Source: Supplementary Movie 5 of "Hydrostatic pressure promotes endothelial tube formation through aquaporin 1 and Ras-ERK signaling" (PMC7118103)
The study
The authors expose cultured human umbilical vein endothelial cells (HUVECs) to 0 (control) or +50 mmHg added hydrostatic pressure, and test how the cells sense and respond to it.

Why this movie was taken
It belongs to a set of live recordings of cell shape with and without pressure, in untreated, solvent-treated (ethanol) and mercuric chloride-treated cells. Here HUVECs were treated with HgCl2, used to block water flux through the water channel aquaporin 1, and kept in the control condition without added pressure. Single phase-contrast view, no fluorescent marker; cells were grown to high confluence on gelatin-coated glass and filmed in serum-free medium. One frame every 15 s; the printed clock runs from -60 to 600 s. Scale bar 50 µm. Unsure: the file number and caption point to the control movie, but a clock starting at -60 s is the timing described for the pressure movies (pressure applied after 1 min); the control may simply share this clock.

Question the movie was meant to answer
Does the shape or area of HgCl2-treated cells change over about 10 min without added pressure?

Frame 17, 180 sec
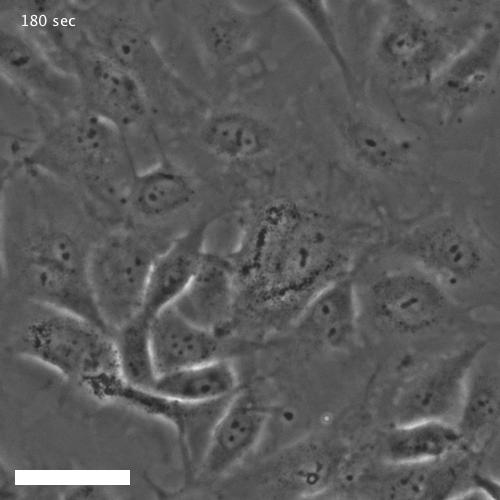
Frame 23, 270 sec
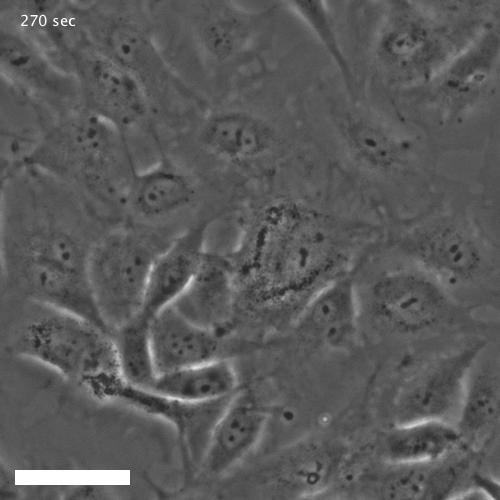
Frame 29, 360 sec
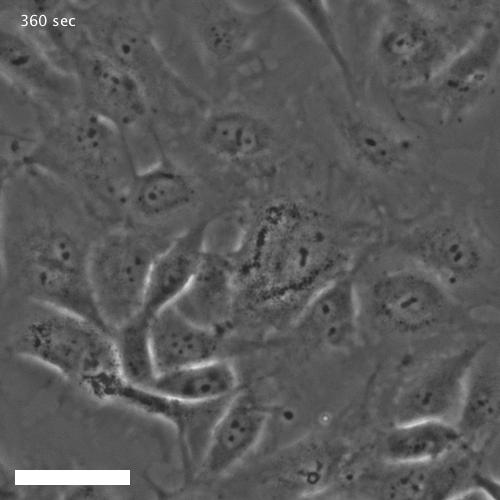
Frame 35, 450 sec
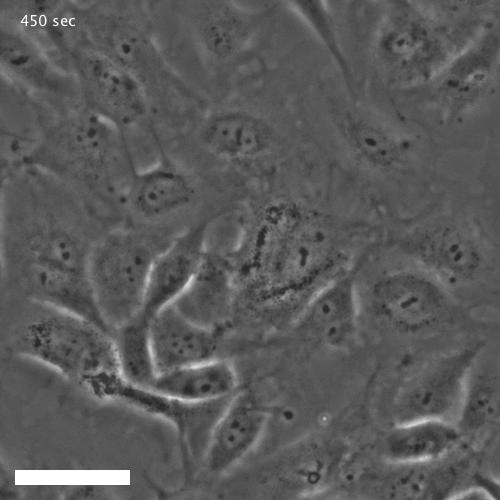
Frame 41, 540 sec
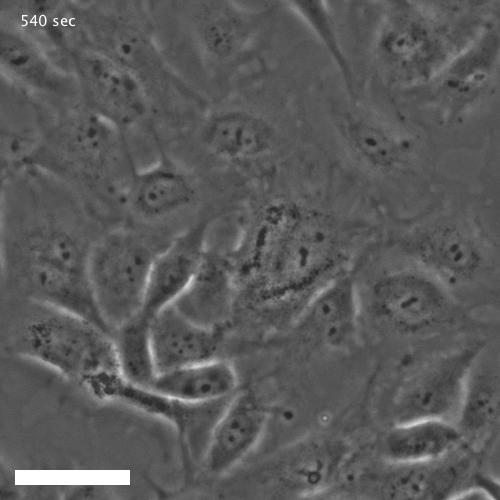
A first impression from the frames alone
Thick narrow cells broaden slowly without blebbing while the thin cells stay fixed. The distance between the bright margins of the narrow compact cell rises by nearly 1 µm (about 7%) by the end, and a separate narrow cell broadens by a few per cent. The change is gradual and does not start at clock zero. Slow swelling from weakened ion pumping fits and would run opposite to the contraction expected under pressure, so it could mask part of a pressure response. Relaxation of cortical tension with flattening fits equally well. A slow focus drift could contribute, although abrupt focus changes moved these margins much less.

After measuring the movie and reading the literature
Two mercury-treated cells widen slightly, without shown swelling
In one field of mercury-treated endothelial cells that hardly move, three of four narrow cells measured grew about 2-7% wider over 11 minutes, but for the clearest one this is a border moving into its neighbour, and whether any cell gained volume was not measured.

Whether any cell swelled cannot be tested here: there is no height, volume or tension signal. What can be tested is whether the margins move, and where.

These endothelial cells received mercuric chloride and no added pressure. The field is strikingly still: after drift correction, median residual motion over ten minutes is 0.37 px here and 0.31 px under mercury plus pressure, against 1.3-1.7 px in the four movies without mercury. Small border movements therefore stand out.

The reported widening is real. Three of four narrow cells widen: the lens by 5-7% across its middle, the lower-right cell by 1.5-5%, and an unreported column-shaped cell by 3-7%. The spindle narrows on three of four lines. The lens widens steadily from the start, with no onset at clock zero or frame 17. It gains 1.4 px during 27 frames without a focus step, so focus does not explain it.

In the lens the growth is one-sided. Its upper margin moves 1.0-1.8 px into the cell above, whose far edge stays put, on three of three lines, while the lens nucleus hardly moves. The long axis shortens by 1.4%. Mean area over twelve outlines is 1.003. The lens interior lightens and its dark bodies do not separate. I infer a shifting border, perhaps with flattening. This was tested for the lens alone, and a swelling cell would push its neighbour too.

Some measurements lean the other way. All three widened cells gain about 2% in area by a method that under-reads stretch (5.8% for a planted 7%), and only one of the three lightens inside.

The other movies do not single out mercury. Under mercury plus pressure two of eight cells clearly widen. Without mercury, widths change by about -13 to +9%, and some unpressurised control cells widen by 5-7%.

The paper already plots the relevant average. Supplementary Fig. 14b shows area in fifteen mercury-treated control cells rising to about 1.06-1.07 at ten minutes, ethanol controls near 1.03, error bars overlapping. The text says only that mercury-treated cells do not contract. The figure's example is a neighbour in apparently this movie; I measure no area change in it. The nearest opened papers concern size change after tonicity shifts, macrophages and pump block.

Verdict: observation confirmed for the two named cells, cause undecided, low interest. A volume dye across many thick and thin cells would settle it.

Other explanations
(1) Slow swelling, for example from weakened ion pumping: about 18%. For: gradual, before clock zero, no blebs, 3 of 4 narrow cells widen with about 2% area gain; blocked pumping can swell cells (PMC4383472). Against: lens one-sided, long axis shorter, interior lighter and dark bodies not spread; spindle narrows; mean field area unchanged; under HgCl2+pressure only 2 of 8 cells clearly widen. Needed test (volume or height) cannot be run here.
(2) General relaxation of cortical tension with flattening: about 15%. For: lens interior lightens, halo dims on several lens lines. Against: only 1 of 3 widened cells lightens; lower-right halo brightens on several lines; spindle opposite. Needed test (tension or myosin readout) cannot be run.
(3) Focus drift or halo artefact: about 7%. For: three focus steps; no deliberate focus ramp to calibrate. Against: 1.4 px gain without a focus step; steps shift the mid-lens margin by at most 0.4 px.
Masking of a pressure response: not supported by this movie (mean area 1.003, 12 outlines). However, the paper's own HgCl2 control curve does rise, which speaks for a small drift across its 15 cells; error bars overlap the ethanol control.

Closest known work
Nearest: PMC7118103 (source, opened in passages): same cells and condition, plots a slow rise of mean area in HgCl2 controls. Left as new: only that individual narrow cells in one such movie differ (3 of 4 widen, 1 mostly narrows) and that for the lens the border moves at a neighbour's expense.
PMC7780103 (opened in passages): AQP1-overexpressing cells change size gradually over 5-15 min after hypotonic or hypertonic shift; similar timescale, but driven by tonicity; the passages returned for HgCl, mercury and volume showed no mercury.
PMC9792784 (opened in passages): 1 µM HgCl2 restricts LPS-induced size increase of macrophages at 24 h by flow-cytometry scatter; same agent, opposite direction.
PMC4383472 (opened in passages): review of swelling when pumping or metabolism is blocked; mechanism only.
PMC3600517, PMC7922270 (not opened, abstract openings only): HgCl2 toxicity in other cell lines.
The searches made returned no paper on minute-scale widening of HgCl2-treated HUVECs; they cover titles and abstracts only.

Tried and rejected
Stage drift: removed. Focus: too small to explain the lens. Inner-edge width: noisy and jumped with focus, not used. Early lines of a check replaced by peak-tracked lines. Column line y=340 of a check (+13%) captured a shifting faint edge and was dropped. Discarded for edge jumps: movie 6 lensA (-3.9%, noise 0.67 px), movie 3 line a (-8.1%, noise 1.31 px), movie 2 lines 'lens' and '(330,250)' (jumps of 4.8 and 8.0 px). Measurements against my reading: about 2% area gain in all 3 widened cells; no lightening in 2 of 3; the paper's rising mean curve. Also, the area loss of the cell above shares a border with the lens and is not independent evidence. An earlier draft put the gain during stable focus at about 1 px; re-measured as 1.4 px. Outlines and lines were chosen by me, unblinded.

